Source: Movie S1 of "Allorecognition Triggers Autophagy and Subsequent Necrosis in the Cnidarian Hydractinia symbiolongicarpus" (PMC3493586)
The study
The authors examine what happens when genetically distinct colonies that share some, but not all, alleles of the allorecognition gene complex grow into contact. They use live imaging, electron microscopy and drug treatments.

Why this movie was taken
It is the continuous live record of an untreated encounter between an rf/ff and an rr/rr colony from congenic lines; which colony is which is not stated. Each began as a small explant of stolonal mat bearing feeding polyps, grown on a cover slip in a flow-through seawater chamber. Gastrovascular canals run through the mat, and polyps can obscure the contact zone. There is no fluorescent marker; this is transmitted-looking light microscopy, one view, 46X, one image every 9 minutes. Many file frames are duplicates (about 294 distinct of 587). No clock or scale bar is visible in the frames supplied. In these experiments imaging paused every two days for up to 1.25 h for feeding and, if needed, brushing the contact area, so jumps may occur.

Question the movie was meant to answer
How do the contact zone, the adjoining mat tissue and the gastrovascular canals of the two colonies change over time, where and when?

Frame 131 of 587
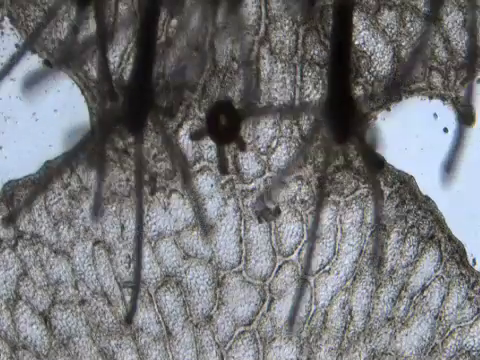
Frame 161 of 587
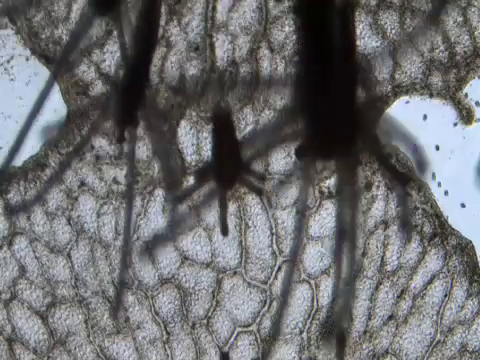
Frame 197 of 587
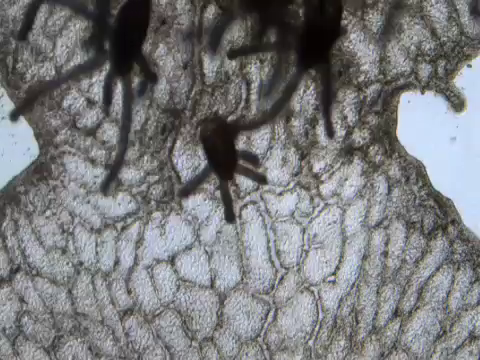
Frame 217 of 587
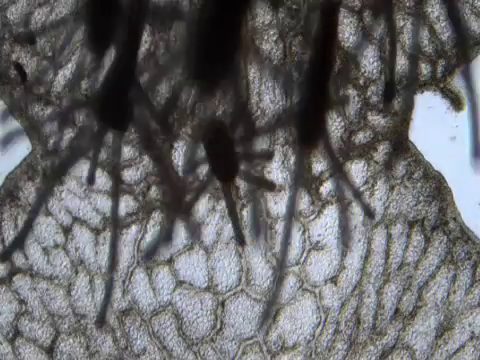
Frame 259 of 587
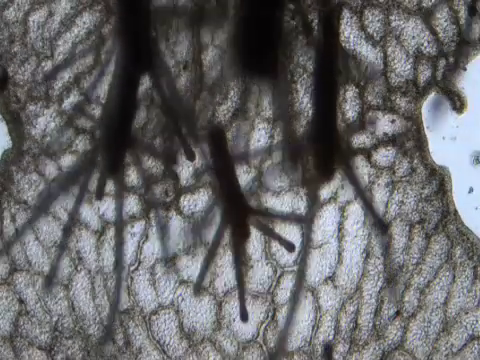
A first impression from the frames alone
Brown canal filling stops near the junction while the joined-looking lower canals stay pale. Seen: after the abrupt break near frame 197, thick brown strands fill the mesh of the upper colony and junction (clear at frames 217-235). Lower-colony canals that reach this mesh stay thin, grey or open. This is roughly 70-100 file frames before the brown bar at frame 302. Known: hydroid polyps move digested food into shared canals after feeding. Inference: if the brown is food, the networks may look joined but exchange little particulate material, or flow may be one-way, so a functional restriction could precede visible rejection. Alternatives are that mainly the upper polyps were fed in view, that the endoderm thickened locally, or that particles were absorbed before crossing.

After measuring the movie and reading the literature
Meal filling halves near the later split line
In one filmed pair of joined hydroid colonies, a probable meal darkened the food canals of both, but the darkening fell by about half close to the line where the colonies separated some 16 hours later; whether anything blocked exchange there was not tested.

The first reader saw brown filling of the upper colony and the join after frame 197 and concluded that the connected lower canals stayed pale. They do not stay pale, but they do fill less, and the place where filling drops is worth recording.

The interruption at 196/197 is real, and a polyp is swollen afterwards. Timestamps in Movie S2 put it near 35 hours after contact. The methods describe hand feeding at such pauses, so I infer a meal.

Over one to two hours the upper colony and junction gain about 0.12 optical density units. Deeper lower canals gain 0.05-0.07. In all, 139 of 173 lower tiles and 97 of 107 upper and junction tiles darken by more than 0.03. Windows without a meal show band medians between -0.013 and +0.022, though a minority of their tiles also pass that threshold. Both sides reach half-rise within two frames of each other and fade by frame 290.

I first read the lower values as smooth fading with distance. A direct test went against that. A step fits better than a straight decline, and the best step lies about 20 pixels below the curve along which the colonies later separate: 0.123 just above it, 0.050 at 20-40 pixels below. The inferred original join, roughly 40 pixels higher, shows no drop. Values rise again toward the lower edge. The curves were drawn by hand after the event and neighbouring tiles are not independent, so this is an association in one encounter.

Movie S3 gives one further feeding. Both colonies darken, with the weakest gain just beneath the seam. That pair had been drug-treated and its seam was already visible, so it cannot show that a restriction comes before separation.

Two accounts remain. Each colony may fill mainly from its own polyps, with a trough or an anatomical difference between them. Alternatively, exchange may already be limited where the split will occur. The rise below and the pale wide canals seen before the meal favour the first; the position of the step favours the second. Nothing in the movie measures exchange.

The source paper says transport at the contact zone matched internal regions in timing and extent and gives no measurement. The nearest study I opened found label fading outward from a fed polyp within a single genotype. What is left as new is the position of the drop, in one untreated pair. Feeding each colony differently coloured food, with compatible pairs as controls, would decide the cause.

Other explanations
1. Functional restriction before visible separation (about 0.2). FOR: halving within about 20 px of the later scar in S1; weakest gain just below the seam in S3 (0.06-0.07, against about 0.10-0.12 above and 0.11 deep below). AGAINST: lower canals still darken with nearly the same half-rise frame; the first 40 px below the inferred join rise as much as the upper colony (0.104, 0.125); the S3 seam is already visible; canals run parallel to the split line, so anatomy and place are confounded.

2. Distance from fed polyps alone (about 0.1). FOR: upper-to-lower decline; literature. AGAINST: step beats linear and ramp; values rise again below.

3. Endodermal thickening or lumen change rather than contents (about 0.15 as main cause, likely contributor). FOR: pale lower lumens narrow to dark lines between 200 and 222. AGAINST: reddish material in lower canals, swollen polyp.

4. Optical or focus artefact (under 0.05). Local ratios cancel brightness, the rise develops gradually after the break, and null windows are near zero.

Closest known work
PMC4567339 (opened by keyword passages) is nearest: food label centred on the fed polyp in a diffusion pattern, in Hydractinia symbiolongicarpus diminishing toward the periphery at 5 h; it also cites Bumann and Buss, label staying mostly on the fed side. Differs: one genotype, no join. Left as new: a measured halving near the later split line of an allogeneic pair.
PMC3493586 (source, opened): same movie, qualitative statement of matched transport.
PMC3276163 (opened by passages): genetics of transitory fusion; no transport data in those passages.
PMC6121865 and PMC4659590: search results only, not opened.

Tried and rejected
My first reading, a smooth fading with distance unrelated to the separation line, was rejected by the step test. Whole-movie contrast found only one clear feeding pulse, so no second event could be compared in S1. Blue-minus-red absorbance was too noisy to rank sides. Phase correlation was unreliable at the break; patch matching was used instead. One percentile call failed for memory and was rerun.

